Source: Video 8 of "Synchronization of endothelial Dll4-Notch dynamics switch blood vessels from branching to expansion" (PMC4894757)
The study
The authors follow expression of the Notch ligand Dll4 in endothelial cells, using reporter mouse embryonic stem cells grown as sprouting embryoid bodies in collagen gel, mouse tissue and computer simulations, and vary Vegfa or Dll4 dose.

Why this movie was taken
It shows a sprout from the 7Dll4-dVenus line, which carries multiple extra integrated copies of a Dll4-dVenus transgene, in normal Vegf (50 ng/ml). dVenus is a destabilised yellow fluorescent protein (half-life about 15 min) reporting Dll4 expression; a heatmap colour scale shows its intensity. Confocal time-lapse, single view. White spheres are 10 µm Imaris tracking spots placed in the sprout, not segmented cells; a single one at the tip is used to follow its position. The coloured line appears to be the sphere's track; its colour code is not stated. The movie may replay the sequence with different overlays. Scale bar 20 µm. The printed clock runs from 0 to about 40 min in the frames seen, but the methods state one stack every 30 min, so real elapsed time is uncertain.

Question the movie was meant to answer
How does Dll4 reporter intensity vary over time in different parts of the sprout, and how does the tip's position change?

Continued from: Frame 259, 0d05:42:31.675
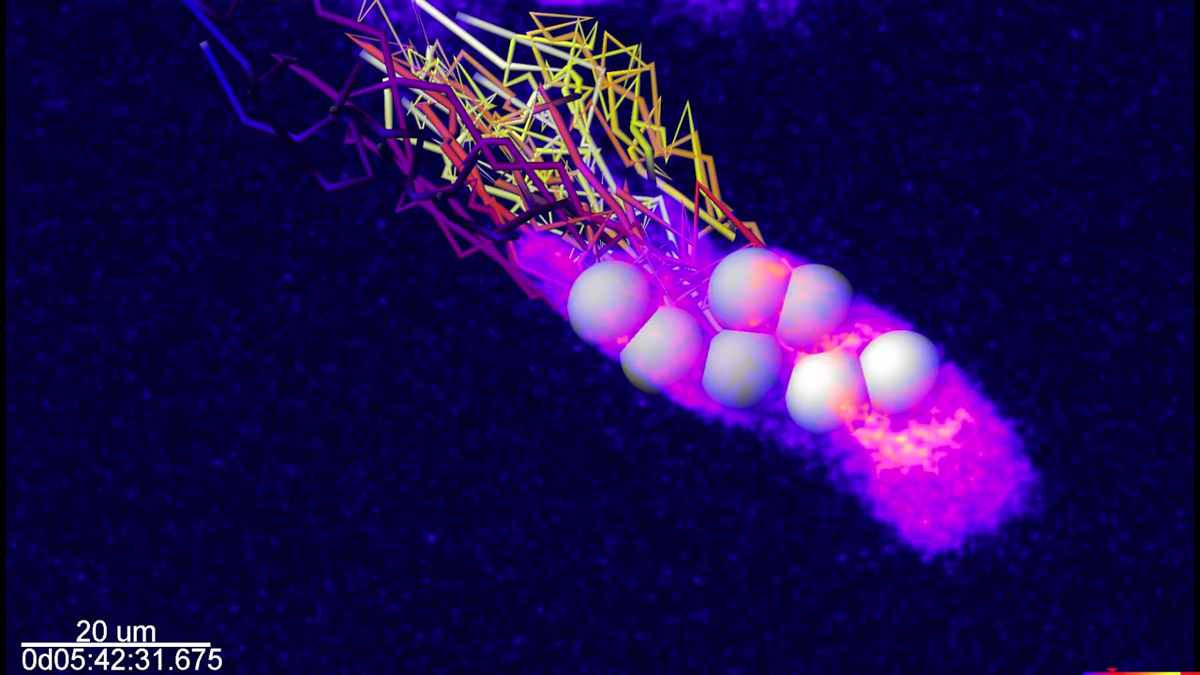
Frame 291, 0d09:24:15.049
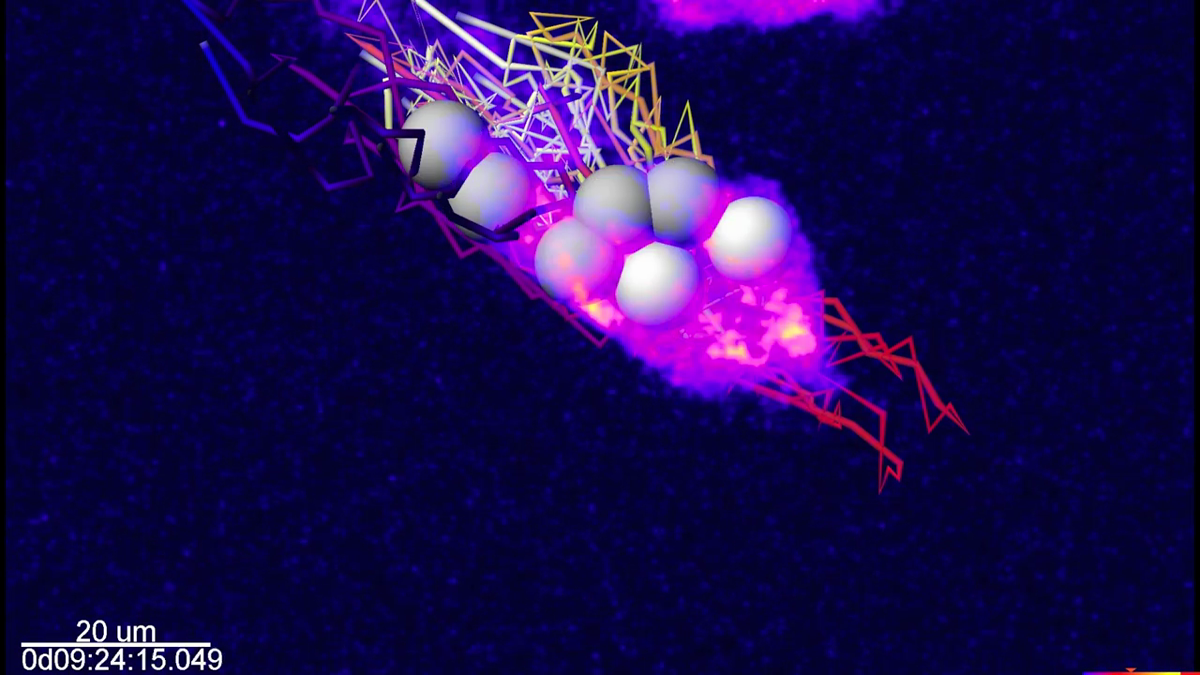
The sprout advances about 5 µm by 7:23, then its front and its tracked body retract almost as one unit. From 7:23 to 9:24 the tip and the foremost and rearmost spots all move back by roughly 30 µm, and the same pair appears to stay foremost. Such a shared shift looks less like a front collapsing on itself than like a body losing its hold on the collagen and being drawn back by the stalk, probably by actomyosin tension. Cell forces aren't measured, however, and spots aren't cells. The tracks left ahead of the tip mark ground gained and then given up.

Dll4 expression in the front is moderate at 6:42, with strong patches behind the edge. A very strong site appears in the body's flank at 7:23, then moves backward at about 7 µm per frame, staying at the end of a limb that parts from the front by 8:03. The site thus leaves with an expressing cell or process rather than switching off where it stood. The front dips at 7:43 and is strong from 8:03 on, through most of its retreat, so high Dll4 does not secure advance.

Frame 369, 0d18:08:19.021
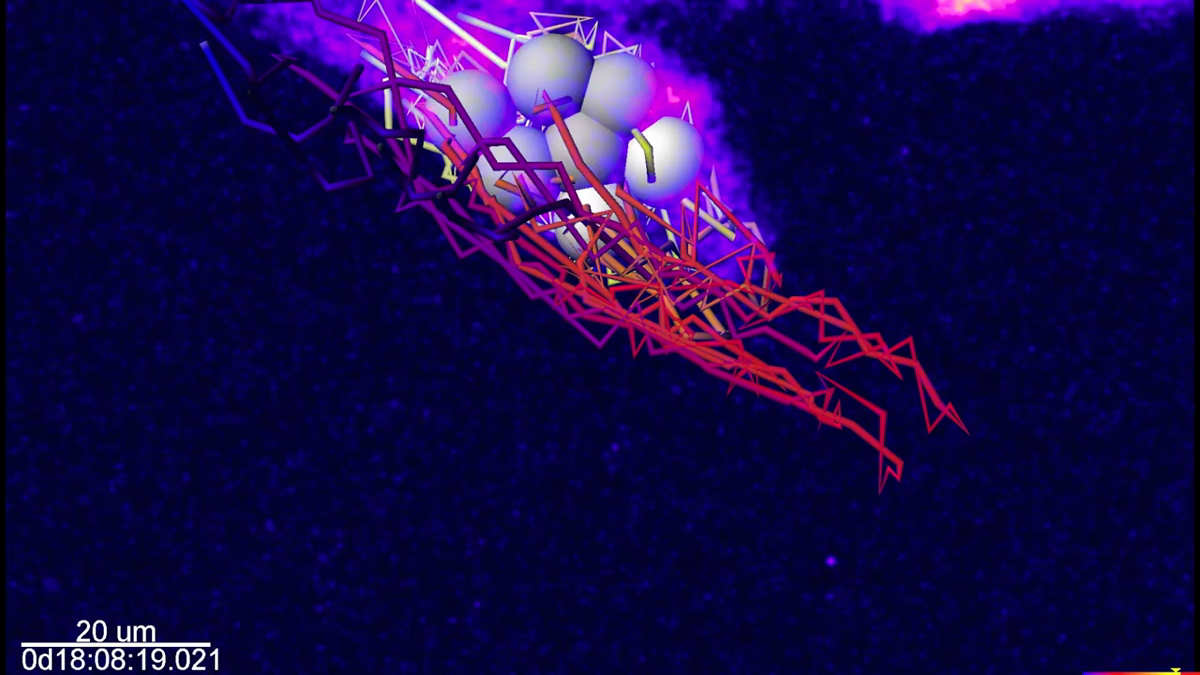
The sprout loses high Dll4 expression at its front and cycles through reaching, splitting and withdrawing without regaining its earlier reach. After 9:24 the strongly expressing front narrows, then spreads while dimming; the foremost spots first drop back, then end about 8 µm further on by 12:05. Forward movement thus continues as Dll4 falls, although thinning may exaggerate the drop.

At 13:26 the spots follow two strands across a dark gap, supporting the earlier two-strand reading but not proving two cells. The front brightens on one flank, then the spotted body withdraws roughly 15-20 µm by 15:06. By 16:07 a weakly expressing mass leads, and the foremost spots have advanced into the nearly dark gap behind it, where they remain at 16:47. The mass itself carries no spot, so the spots can miss the true leading part. By 18:08 the spots have drawn back into a compact cluster, and the leading edge lies about 14 µm further back. The mass is no dimmer than at 16:47, so it has retracted rather than faded.

Neighbouring tissue still expresses Dll4 strongly, arguing against general bleaching. Local feedback or weaker Vegf drive could keep the front low; neither is measured.

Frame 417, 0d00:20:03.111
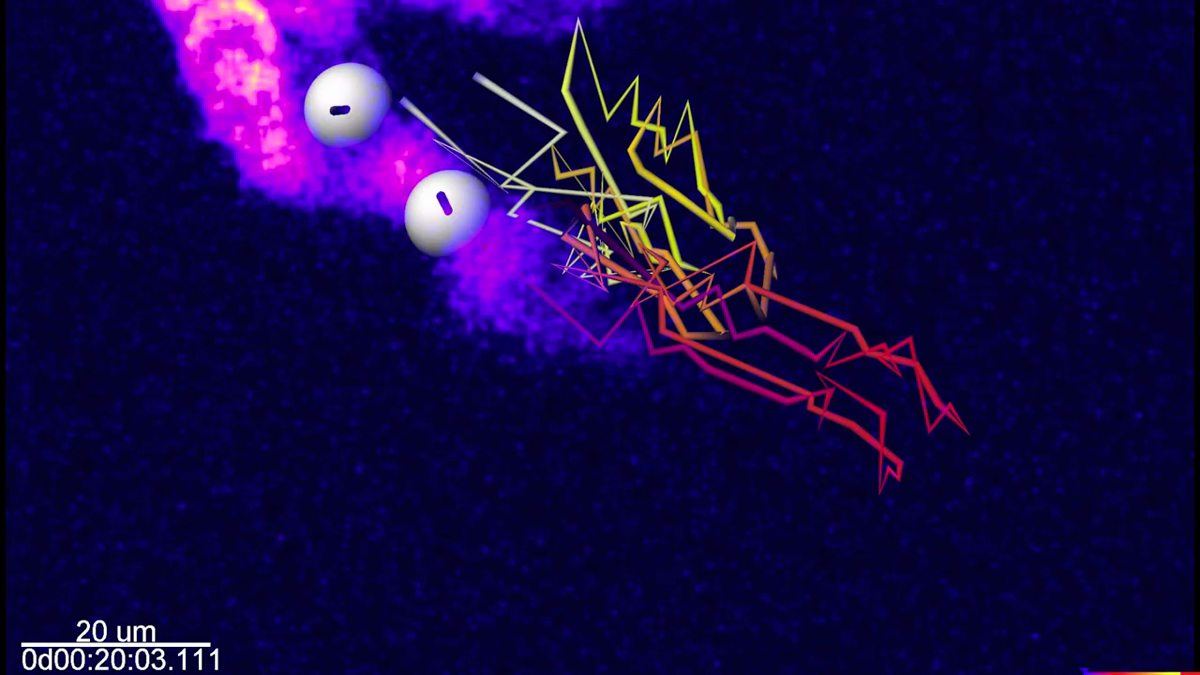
The sprout's leading flank changes before it reaches forward again. Its edge draws back about 10 µm by 19:28-19:49 as a dim limb on one flank withdraws, while a strongly Dll4-expressing column on the other flank is left in front. The sprout then reaches forward through 20:49 to 21:29 with mostly weak Dll4 expression at its leading edge, and withdraws roughly 10-12 µm by 22:30, still short of its earlier reach. A stronger patch returns among the spots in the body at 22:30, so expression can recover behind a retreating front, as local feedback could allow.

The strongly Dll4-expressing neighbouring tissue also reaches furthest near 20:49 and lies back by 22:30, but step by step its movements do not follow the sprout's. Shared tension through the gel or slow drift may contribute, yet most of the sprout's movement is probably its own.

By 0:20 the sequence has restarted with only two spots, again not a biological reset. The early sprout shows strong Dll4 in its stalk, a narrow middle and a weaker tapered front extending about 20-25 µm beyond the leading spot, which thus doesn't mark the true tip here.

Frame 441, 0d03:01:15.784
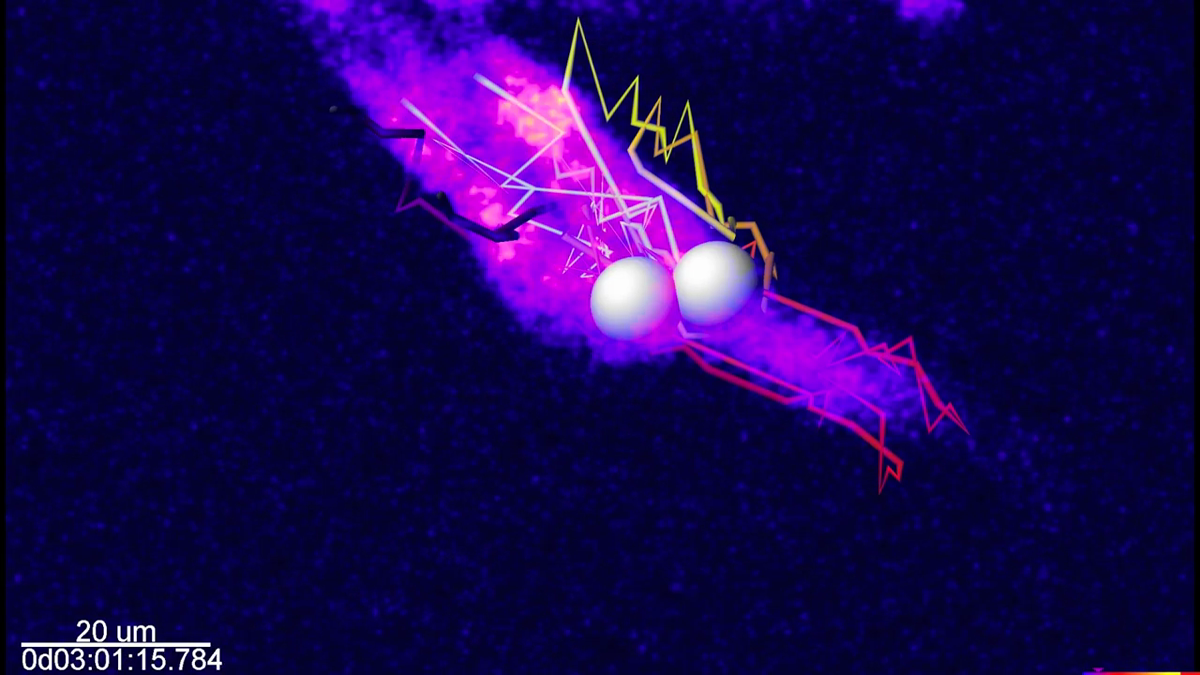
The body of the sprout surges forward late in this replay of its early advance. The two spots shift only modestly until 2:00, then both move about 20-25 µm by 2:41 and nearly stop, while the weakly Dll4-expressing tip process extends perhaps 14 µm. The stalk broadens in the same step, consistent with cells or cytoplasm flowing in behind the process, perhaps pulled by its grip on the collagen. The spots start one behind the other and finish side by side: the rear one catches up without clearly overtaking, and spots aren't cells.

Dll4 signal in the front is moderate at 0:40, strongest at 1:00, weak at 1:20 and only moderate again at 1:40, when the front is compact, then fades as it tapers. The fall after 1:00 is about what dVenus decay allows if production nearly stops. The stalk is weakest when the front peaks and strong when it dims, so the pulse isn't a change in the whole field. Notch feedback acts through transcription and may be slow for swings this fast; compaction or depth changes could contribute. The strongest expression at 2:41 lies in the body's flank behind both spots, not at the tip.

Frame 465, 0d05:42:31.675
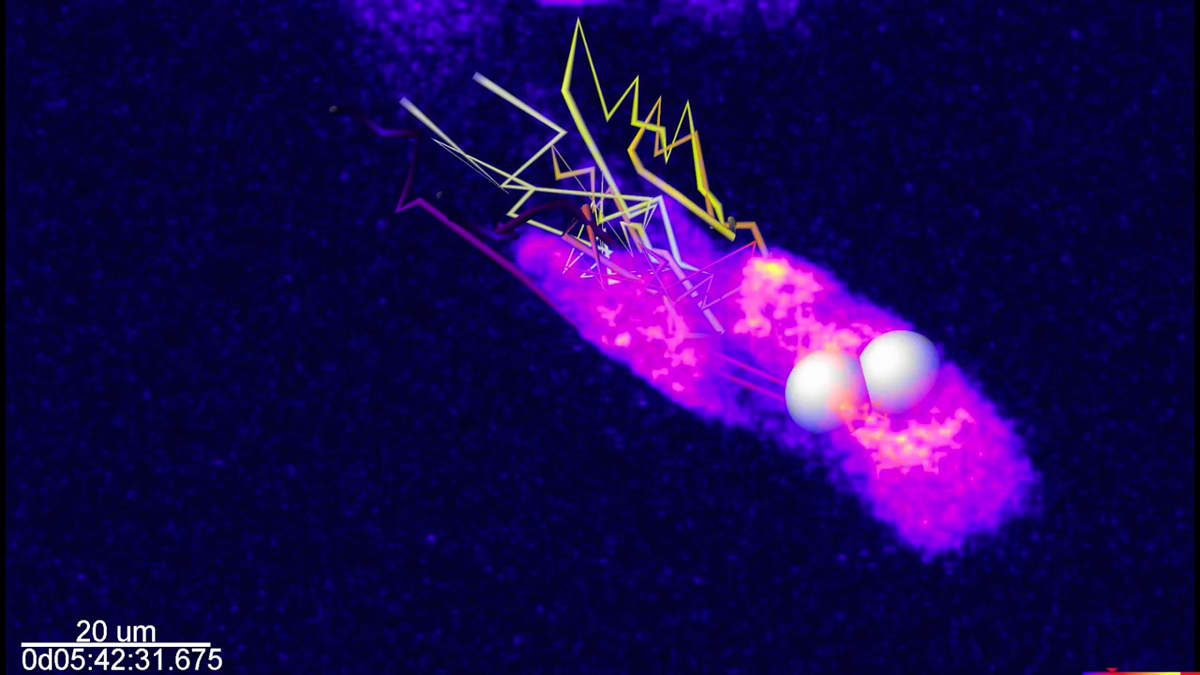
The sprout's front fills from behind after its tip has slowed. The tip gains about 8-10 µm by 4:01 and then nearly stops until a further step of about 5 µm at 5:42. Both spots travel a little over 20 µm in all: they advance steadily to about 4:21, pause until 5:02, then move on by 5:42, consistent with cell body or cytoplasm being pulled in behind an anchored leading edge. The rear spot draws level at 4:21 to 4:42 and is slightly ahead at 5:02, then trails again, so this is a transient catch-up rather than a lasting exchange.

Both spots end in the front mass, with a dim zone opening behind them. Beside that zone lies the very strong Dll4 site seen until 5:02. Two expressing cells overlapping there could have added their signals before parting, so it need not be one persistent expression site.

Dll4 signal in the front falls at 4:21, then rebuilds as material arrives. Renewed expression, thickening or delivery of reporter from behind could each contribute. The leading rim remains weaker than the body.

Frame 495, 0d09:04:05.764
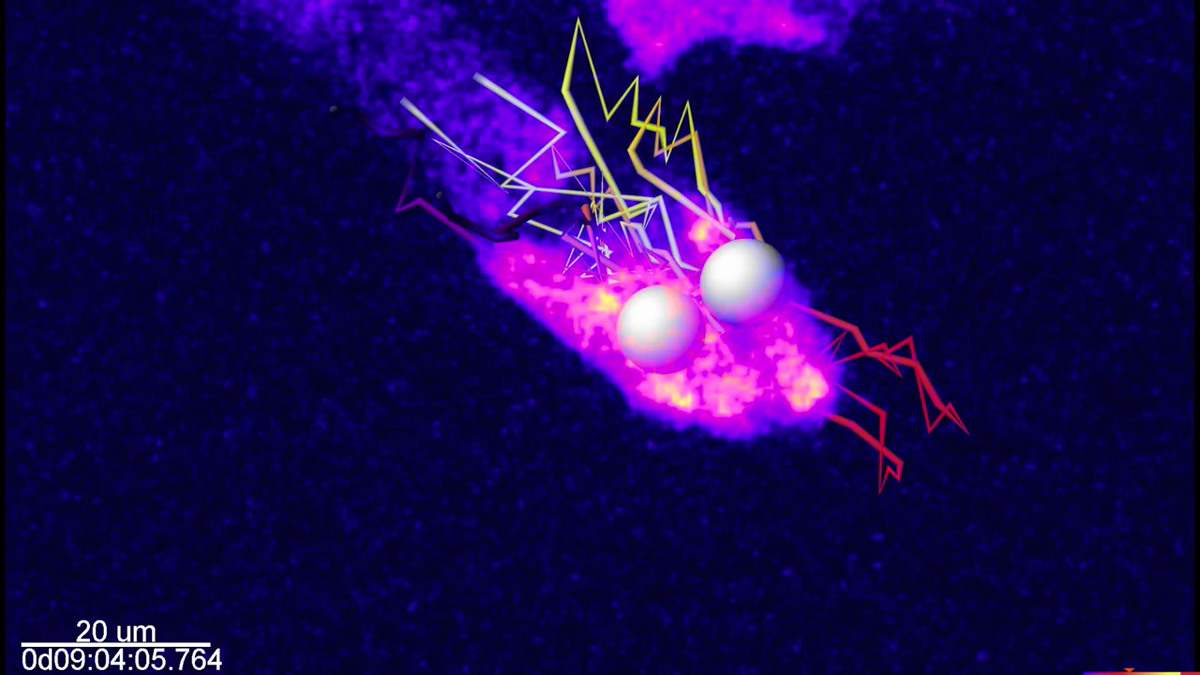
The sprout makes one last forward surge, then loses its hold ahead and is drawn back, fastest at the end. After slipping back at 6:02, both spots advance about 9-14 µm by 6:42, with the rear one drawing level. They hold to 7:23, then retreat nearly 30 µm by 9:04. They lose about 5 µm or less per frame until 8:43, then more than 10 µm in the last step alone. They stay roughly 8-11 µm apart, so the body moves as a unit. Adjoining tissue bulges forward at 9:04 while the sprout retreats, which makes gel drift an unlikely main cause here. Failing collagen adhesion under stalk tension remains a guess.

Dll4 signal in the front is weak at 6:02, recovers, dips again at 7:43, and is strong from 8:03 through the rest of the retreat, with bright patches at 9:04 that compaction may intensify. The very strong flank site at 7:23 stays at the end of the rear limb as it separates by 8:03, as expected if two Dll4-expressing regions, probably different cells, are pulling apart. That limb's remnant is gone by 9:04, as the adjoining tissue bulges, consistent with being drawn in.

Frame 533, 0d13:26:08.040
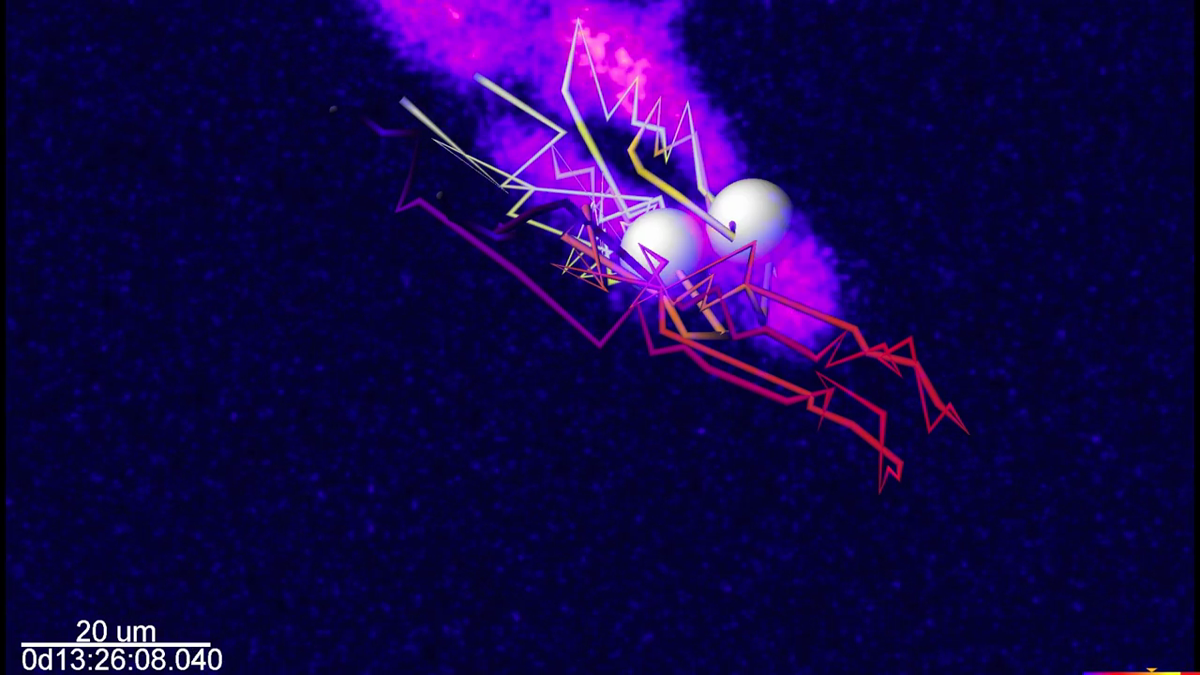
The sprout's tip gives up far less ground than its body, which moves to and fro behind it. By 9:44 both spots have drawn back roughly 12 µm, yet the leading edge slips only about 3 µm, and about 8 µm in all by 10:24. The edge then re-extends about 9 µm as a narrow process by 11:05. By then the spots are about 15 µm apart; both advance by 12:05, the rear one about 17 µm, and the front broadens. This fits a tip with partial grip on the collagen that protrudes again, with the body later pulled or pushed forward.

Dll4 signal in the front drops steeply by 9:44, before the narrowest stage, so thinning alone is an unlikely cause; lower production is plausible, perhaps through Notch feedback. The stalk meanwhile brightens, most clearly at 10:24.

From 12:45 two strands flank a dark gap, with one spot beside each. Stronger expression shifts from one strand's base to the other strand by 13:26, as Notch-linked alternation or cell movement could produce. The tip then withdraws about 4-6 µm.

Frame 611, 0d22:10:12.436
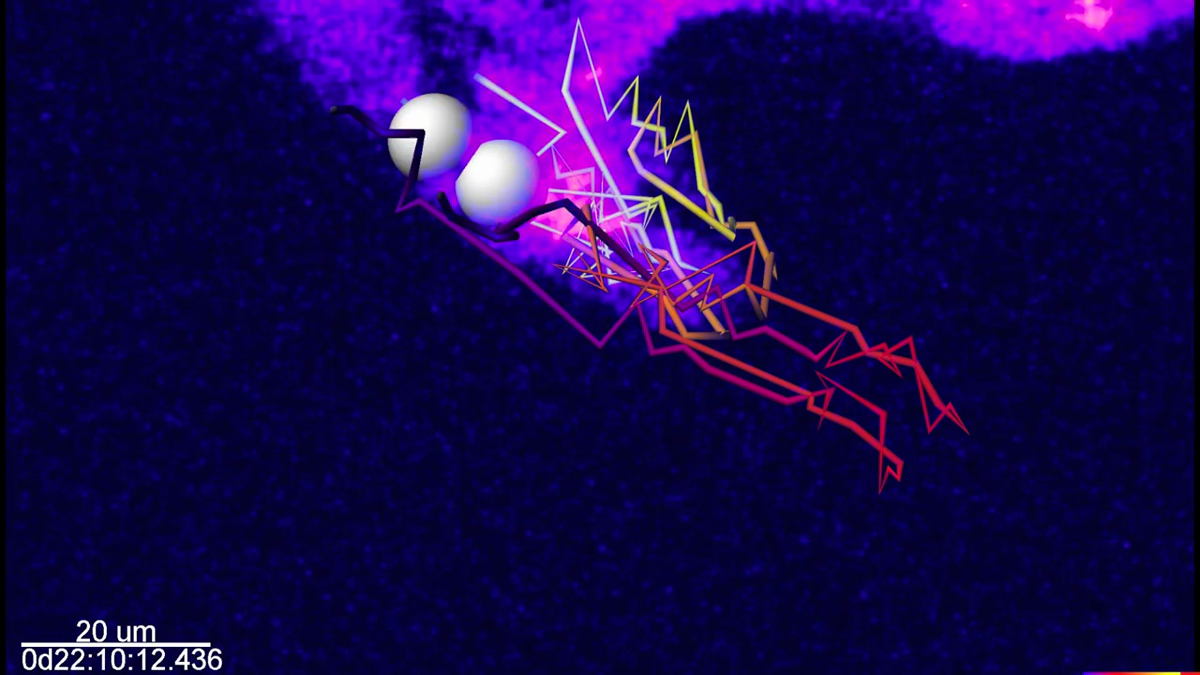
The sprout changes which tracked region leads, and then changes back. By 14:46 both spots and the front withdraw about 12-17 µm. At 16:07 the spots advance again, yet they lie in a nearly signal-free gap behind a faint leading mass. They may therefore follow very weakly expressing cytoplasm, which would favour a thin link across the gap.

By 17:48 that mass is a moderately expressing column on one flank. From 18:28 its forward part dims and shortens, while its brightest signal lies at its base, and the opposite flank's strong column comes to the front by 19:28. The spots show the same change: the one that started foremost falls back, the second moves forward with the new column, and by 20:29 the second leads by about 18 µm. They are level again at 20:49, and by 21:29 the original leads by about 13 µm. This is a clear but temporary overtaking of tracked positions, though spots aren't cells. Published tracking of other sprouts reports tip overtakes every few to about 15 hours (PMC4654812). Notch-linked alternation could drive it, but so could ordinary back-and-forth cell movement.

By 22:10 both spots have dropped back more than 10 µm from 21:50, while the dim tip stays forward with a bright patch behind it.

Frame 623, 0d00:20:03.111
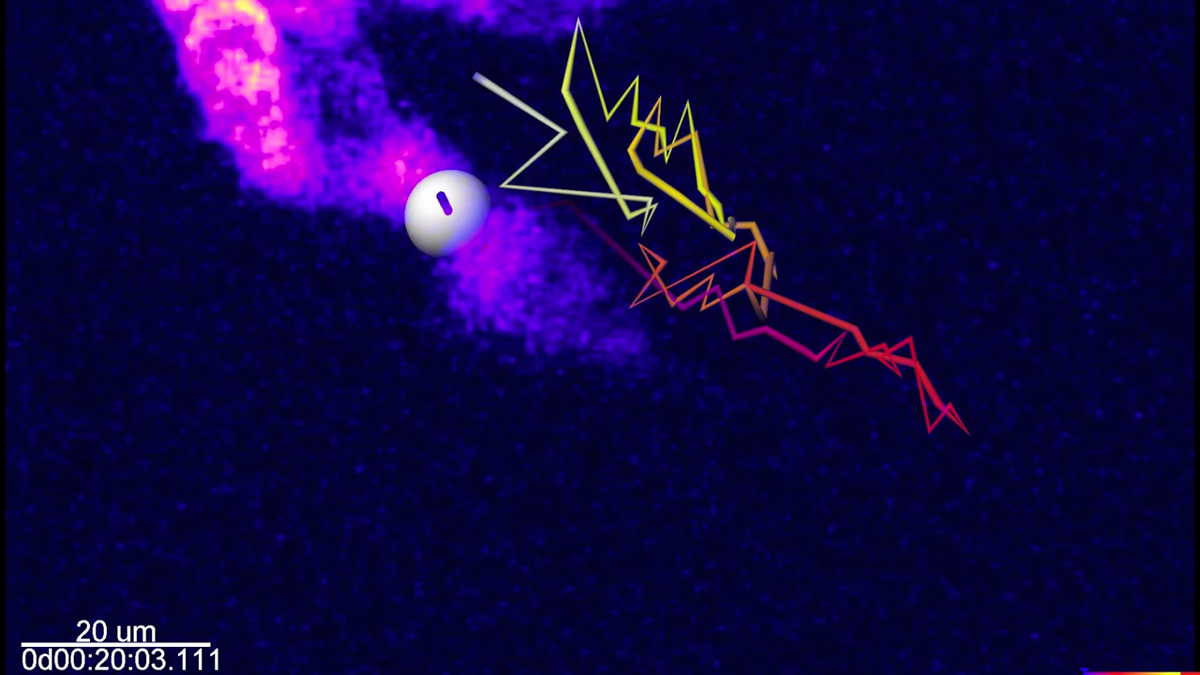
The sprout ends the sequence shuttling back and forth rather than settling on a new leading cell. The tracked region advances about 9 µm to rejoin a strongly Dll4-expressing body at 22:30, then drops back about 11-15 µm by 22:50, with an expressing patch ahead of it. The visible edge is then within about 3 µm, along the growth axis, of where it began, so the whole excursion leaves almost no net advance.

The replay then restarts with one tracking spot. By 0:20 the rounded front has spread into a tapered process whose edge advances roughly 13 µm, while the spot moves only about 3 µm. The spot thus follows the rear of the front, about 25 µm behind the visible tip, and will underreport protrusion.

The front's intense Dll4 crescent fades as the stalk becomes strongly positive, the reversal Notch feedback could produce. Twenty minutes is short for that, however. Spreading could dilute dVenus in the front, and the abrupt change to a grainier, more diffuse image suggests that depth or focus also contributed.

